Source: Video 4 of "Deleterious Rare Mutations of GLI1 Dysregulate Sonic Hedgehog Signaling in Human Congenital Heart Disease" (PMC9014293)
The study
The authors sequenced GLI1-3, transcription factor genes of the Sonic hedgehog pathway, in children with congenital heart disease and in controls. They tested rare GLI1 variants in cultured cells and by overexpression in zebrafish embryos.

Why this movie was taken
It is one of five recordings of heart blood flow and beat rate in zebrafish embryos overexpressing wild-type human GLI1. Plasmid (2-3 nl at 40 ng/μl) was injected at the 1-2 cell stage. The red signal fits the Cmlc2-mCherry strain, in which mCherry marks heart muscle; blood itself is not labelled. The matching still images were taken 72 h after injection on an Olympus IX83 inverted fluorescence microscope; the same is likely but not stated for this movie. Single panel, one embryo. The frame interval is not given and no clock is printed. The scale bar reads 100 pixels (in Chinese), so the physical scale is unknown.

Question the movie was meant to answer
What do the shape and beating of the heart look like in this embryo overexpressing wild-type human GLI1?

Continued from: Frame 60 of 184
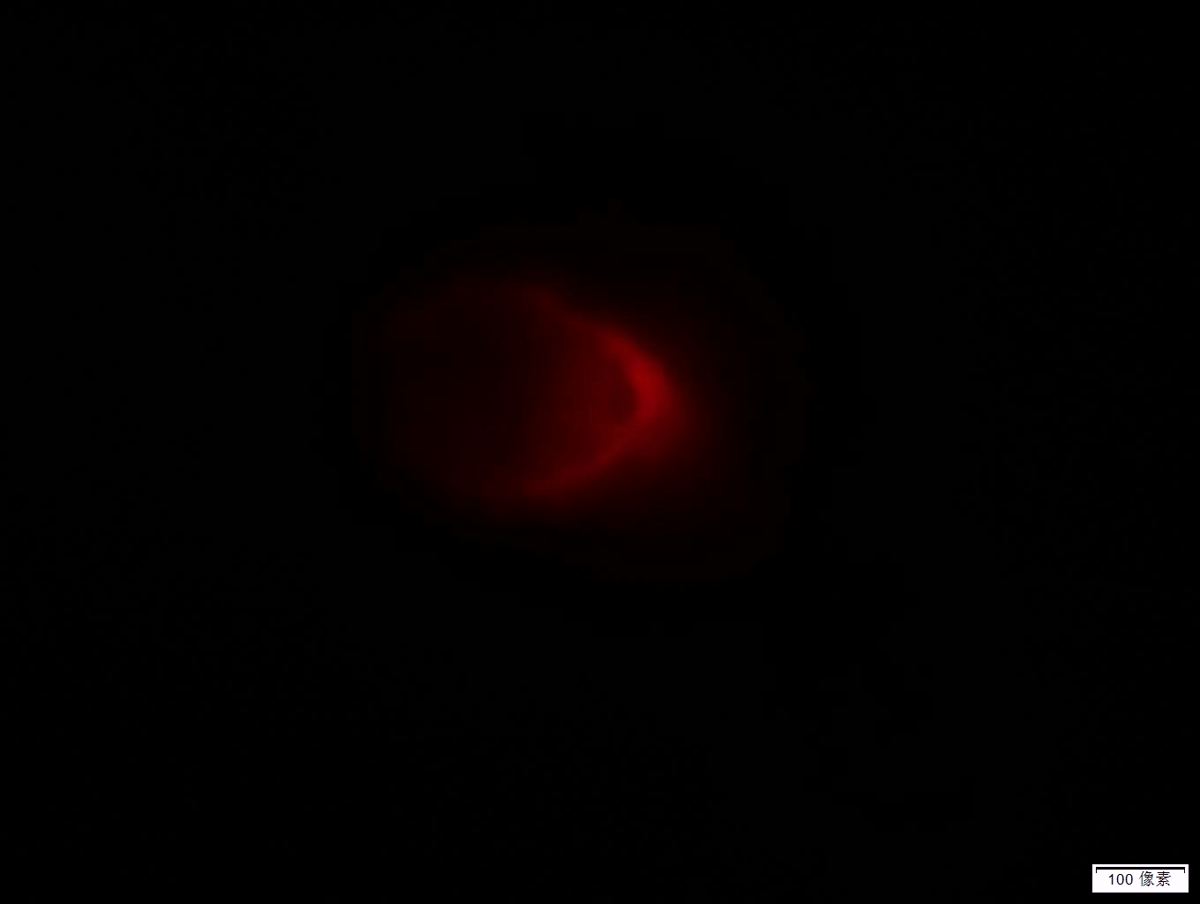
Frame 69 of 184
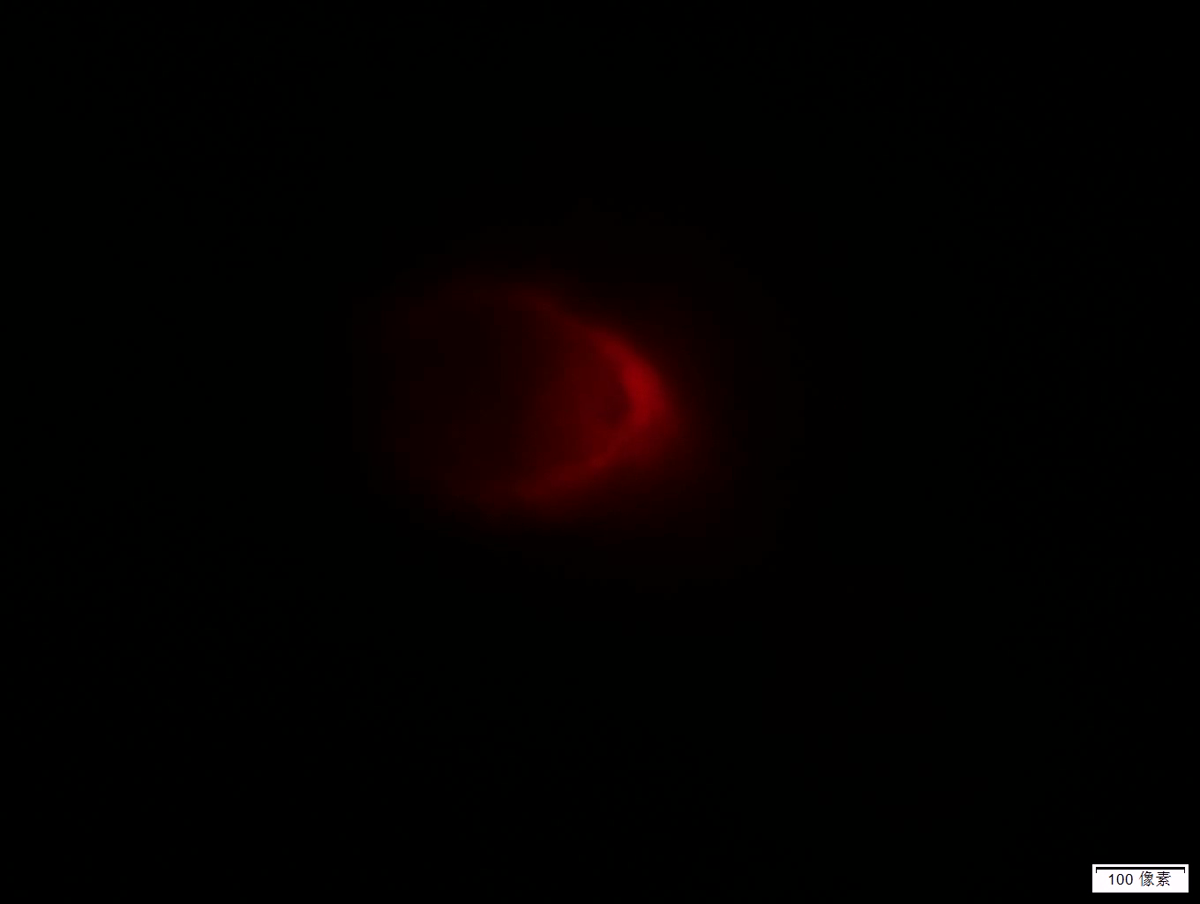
The heart relaxes after the beat at frame 59 and makes no further stroke. From frame 60 to 63 the mCherry-labelled apex moves quickly back inward, then creeps on slightly to frames 67-68. The fainter sac's wall eases outward over the same frames. The band does not thicken and no recoil follows, so this is not a new contraction.

The same slowing return followed the earlier beats. It fits cardiomyocytes relaxing as calcium is cleared, the cap recoiling from its filled shape and the sac, probably the atrium, widening as it refills. A lasting shift of the embryo is a weaker explanation, because the change is gradual and recurs after each beat.

At the spacing so far the next beat would fall near frame 74. This quiet stretch is thus an ordinary part of the cycle and points to neither arrest nor a GLI1 effect.

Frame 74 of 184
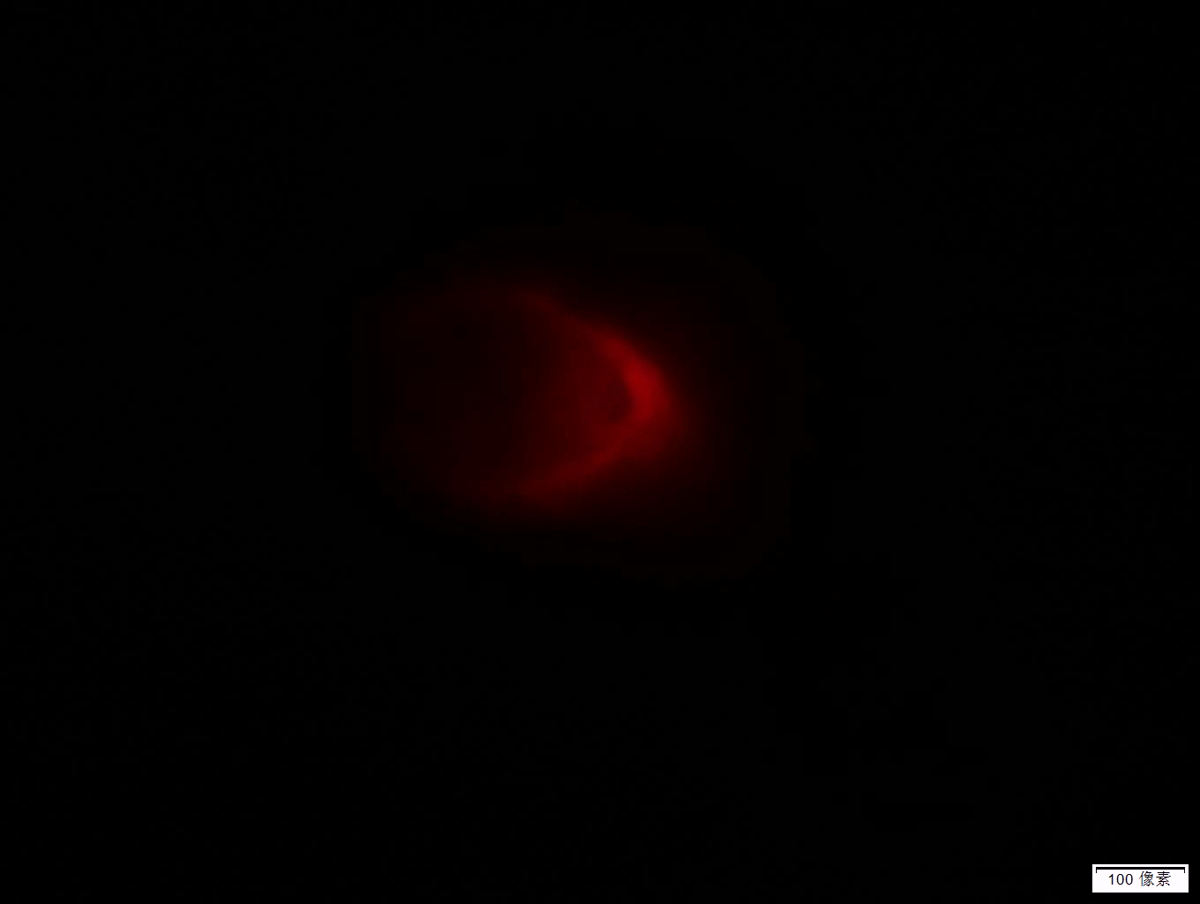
The heart probably makes its fifth beat here, but the frames catch only its edges. To frame 72 the mCherry-labelled wall rests. At frame 73 the stronger arm eases slightly inward, and at frame 74 the apex sits slightly outward, the weaker arm lies a little nearer the lumen and the bend looks more angular. The fainter sac narrows a little in the same step, and the dim pocket inside the apex is easier to see.

A small pull-in followed by an outward shift with a narrowing sac is the order seen at frames 28-29 and 58-59, at about a quarter of the size or less. It comes 15 frames after the last beat, when one was due. The recording holds a single picture for two or three frames about every tenth frame, and one such hold starts here, so the strongest moment may have fallen between pictures. A truly weak beat would look the same.

The even timing favours a continuing rhythm. The small size cannot be read as failing contraction or a GLI1 effect.

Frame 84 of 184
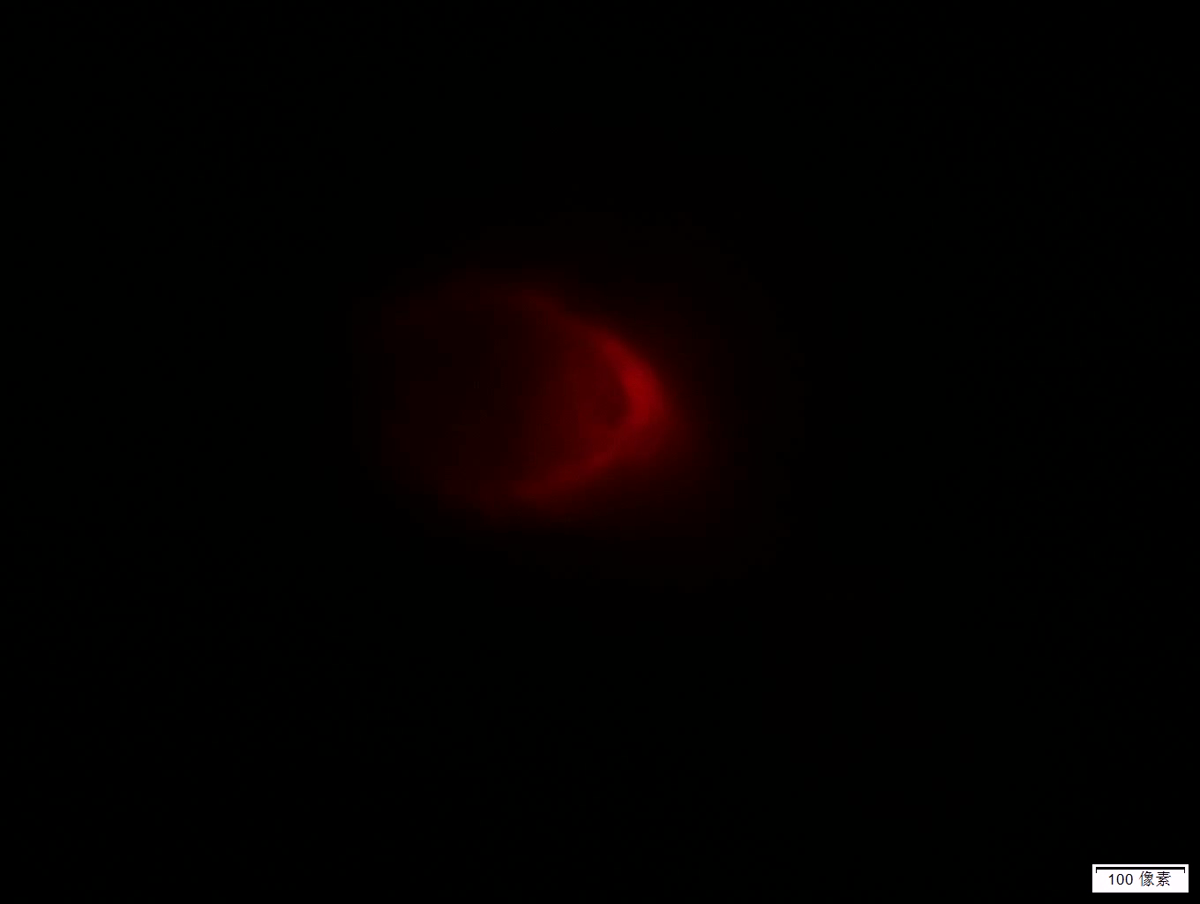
The heart relaxes after the small movement at frame 74 and stays between beats. The mCherry-labelled apex keeps its slightly outward, angular set through frame 76, where the same picture is held. It then draws in by about frame 79 and only flickers to frame 84, with the stronger arm in a smoother curve. The fainter sac's wall eases outward slightly. The band does not thicken and no recoil follows, so the cardiomyocytes show no new contraction.

This is the same return to rest that followed the larger beats, which supports reading frame 74 as a beat whose peak was missed rather than as slow filling of the chamber. A small sideways drift of the embryo may add to the flicker.

At the 15-frame spacing the next beat is due near frame 89. Frame 84 lies only 10 frames after the last, so this pause is ordinary for the cycle and says nothing about excess GLI1.

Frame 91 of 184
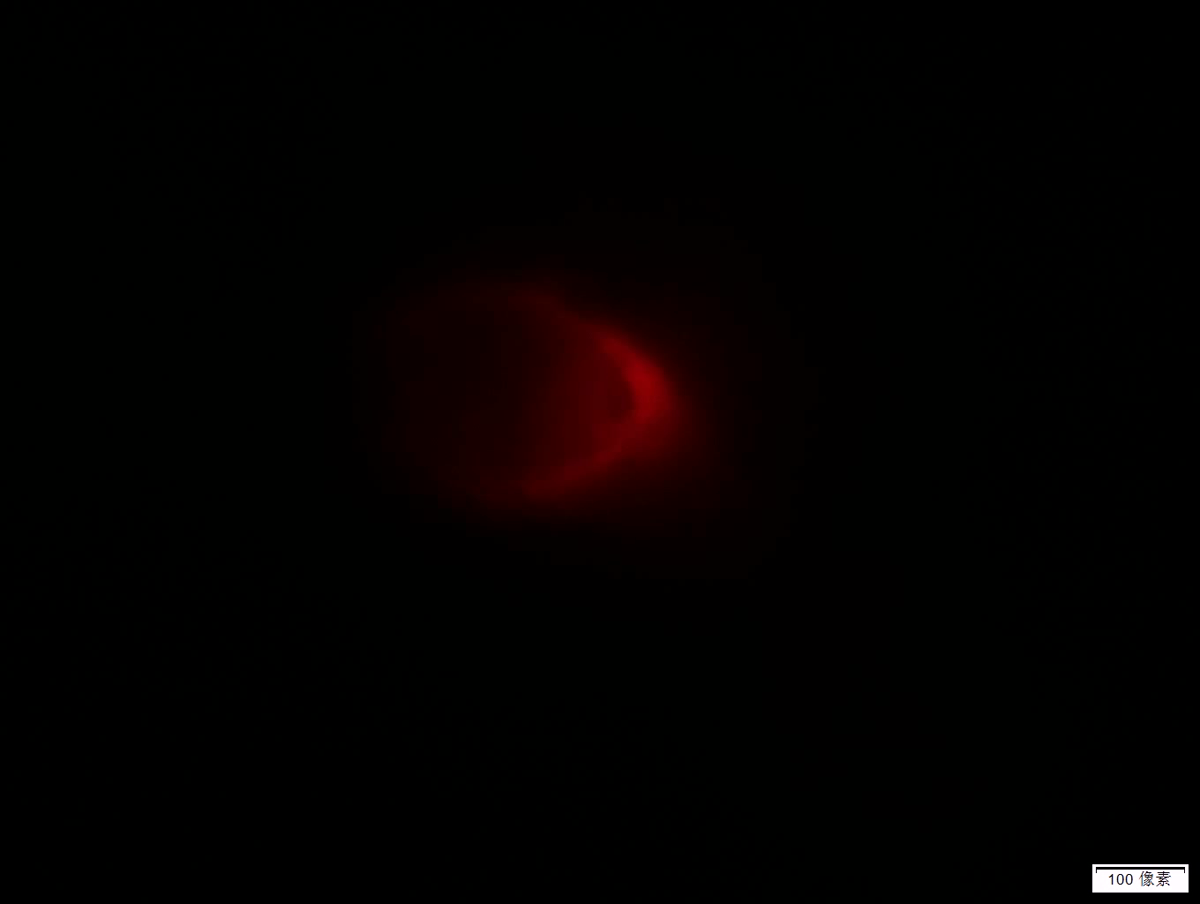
The heart beats again when the 15-frame spacing predicted, with the same two-step motion as at frames 28-29 and 58-59. The wall hardly changes to frame 88. At frame 89 the stronger mCherry-labelled arm pulls inward, straightens and broadens, and the apex draws in. At frame 90 the cap is thrown outward by about 6% of the heart's visible length and widens, while the fainter sac narrows sharply from the weaker-arm side. By frame 91 most of this has reversed and the wall is settling.

The sac's narrowing as the cap widens again fits an atrium pushing blood into a ventricle. The whole heart also swings toward the stronger arm, so not all the motion is filling.

The pull-in of the cap one frame earlier, while the sac is still quiet, has now come three times in clear form. It could be ventricular muscle shortening before the atrium, an unusual order, or the first pull of the atrium on the arm beside it. Rate and any GLI1 effect remain undetermined.

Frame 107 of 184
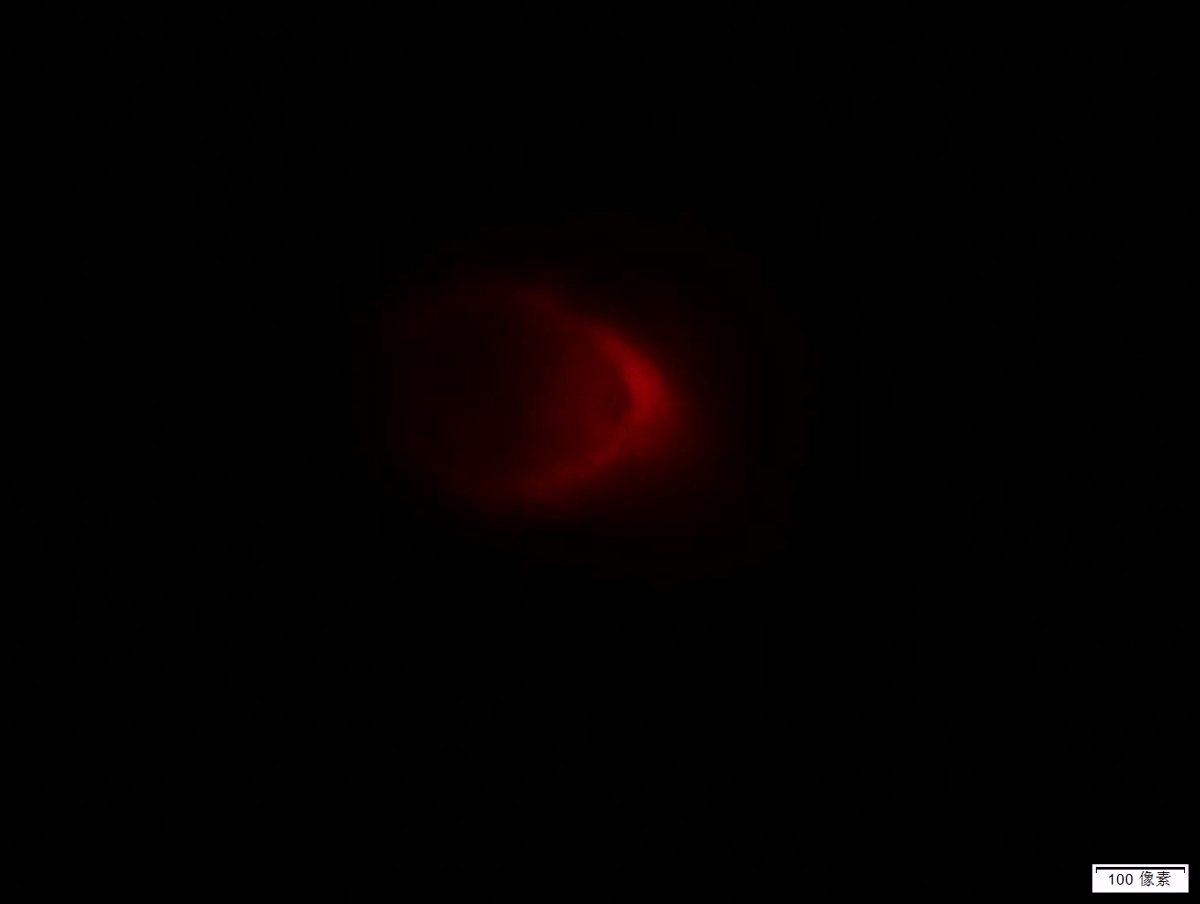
The heart relaxes from the beat at frame 90, shifts sideways slightly, and then beats again at about frame 104. By frame 92 the mCherry-labelled apex is back near rest. At frame 97 both the cap and the fainter sac move together toward the weaker arm, with little change in the width of either, so this is a small shift of the whole heart, probably by the embryo, rather than a contraction.

At frame 104 the apex moves outward and the sac's wall on the weaker-arm side moves inward, the pattern of the earlier beats at about a third of the size. The same picture is held through frame 106, so the peak was probably missed, and by frame 107 the wall has mostly returned.

This movement falls about 14 frames after the last, as the rhythm predicts. The atrium, if that is the sac, is probably still squeezing into the cap on schedule. The smaller size cannot be taken as a weaker heartbeat or a GLI1 effect.

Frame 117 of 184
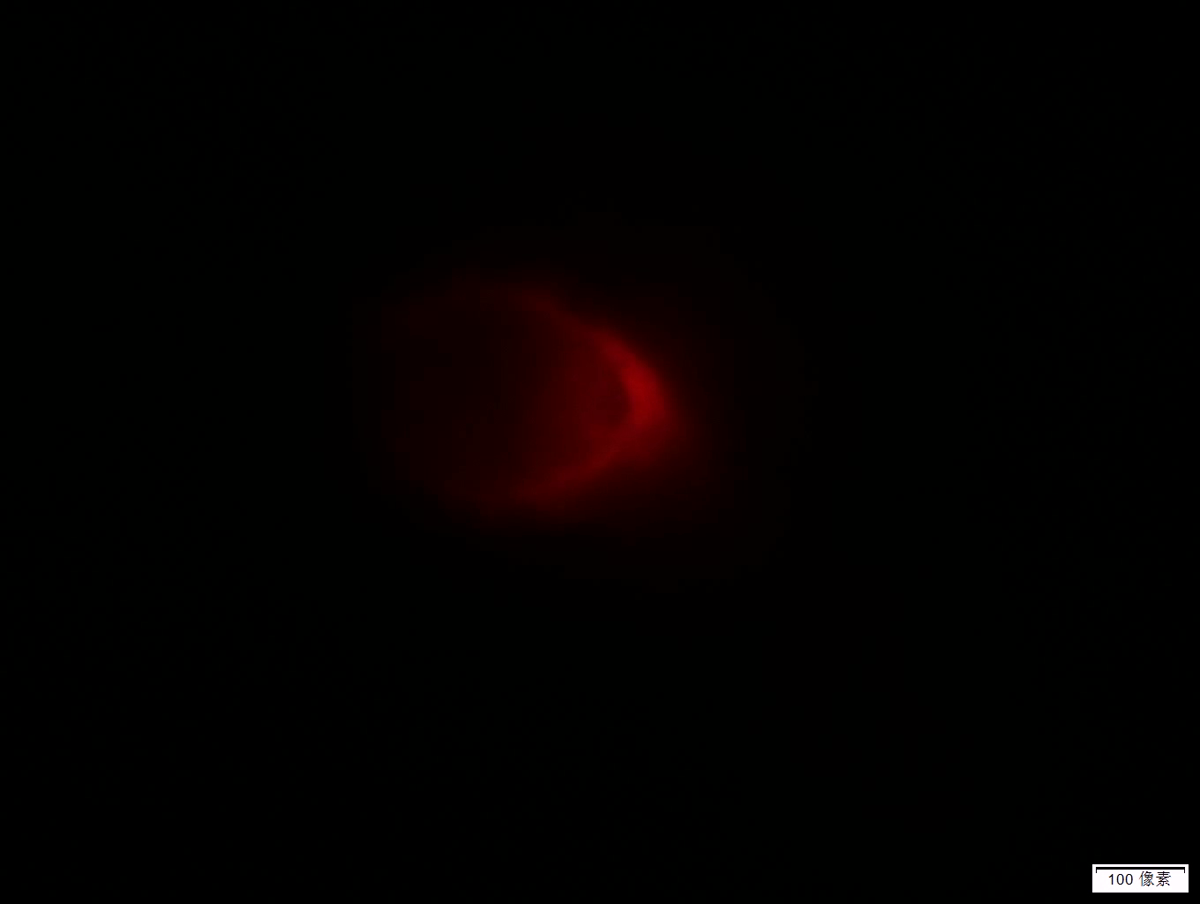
The heart relaxes after the beat near frame 104 and stays quiet, with no pull-in and recoil of the wall. The mCherry-labelled apex eases inward in shrinking steps from frame 107 and then keeps nearly the same curve to frame 117. The fainter sac's wall moves slightly outward over the same frames, and the cap's band does not broaden, so its cardiomyocytes show no clear shortening.

The slow widening of the sac with no outward movement of the cap fits an atrium refilling while the ventricle rests. It fits the finding in other zebrafish larvae that the ventricle fills mainly when the atrium contracts (PMC8771564). Elastic recovery of both walls would look much the same without labelled blood.

The rest has lasted about 13 frames, close to the usual spacing, so the next beat is due near frame 119. Beat rate and any effect of excess GLI1 remain undetermined.

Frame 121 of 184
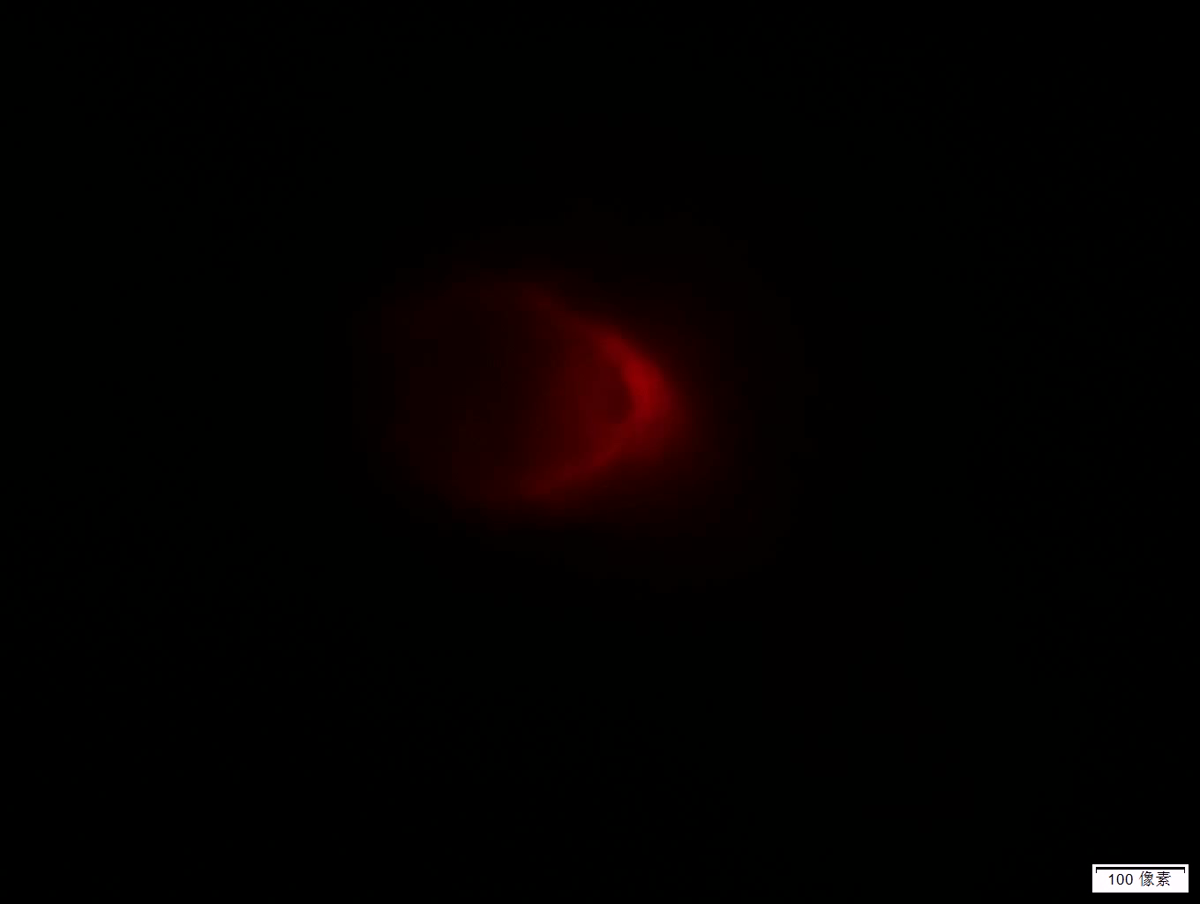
The heart beats on schedule, and this time successive frames catch the beat moving through it. At frame 118 the stronger mCherry-labelled arm eases slightly inward. At frame 119 the far end of the fainter sac moves inward by about 3% of the heart's visible length, while the cap shifts outward and its band broadens. At frame 120 the far end has widened again but the sac's wall nearer the cap on the weaker-arm side has moved in, the apex is at its farthest, and the pocket inside it looks darker and wider. By frame 121 the wall is settling.

A squeeze that starts at the end away from the cap and reaches the cap one frame later is what an atrium contracting from its inflow toward the canal should show, with the ventricle filling last. It also explains why earlier beats looked different: single frames caught different moments of one sequence.

The interval since frame 104 is again about 15 frames, so the rhythm is steady. No rate or GLI1 effect can be read without a time scale and a control.

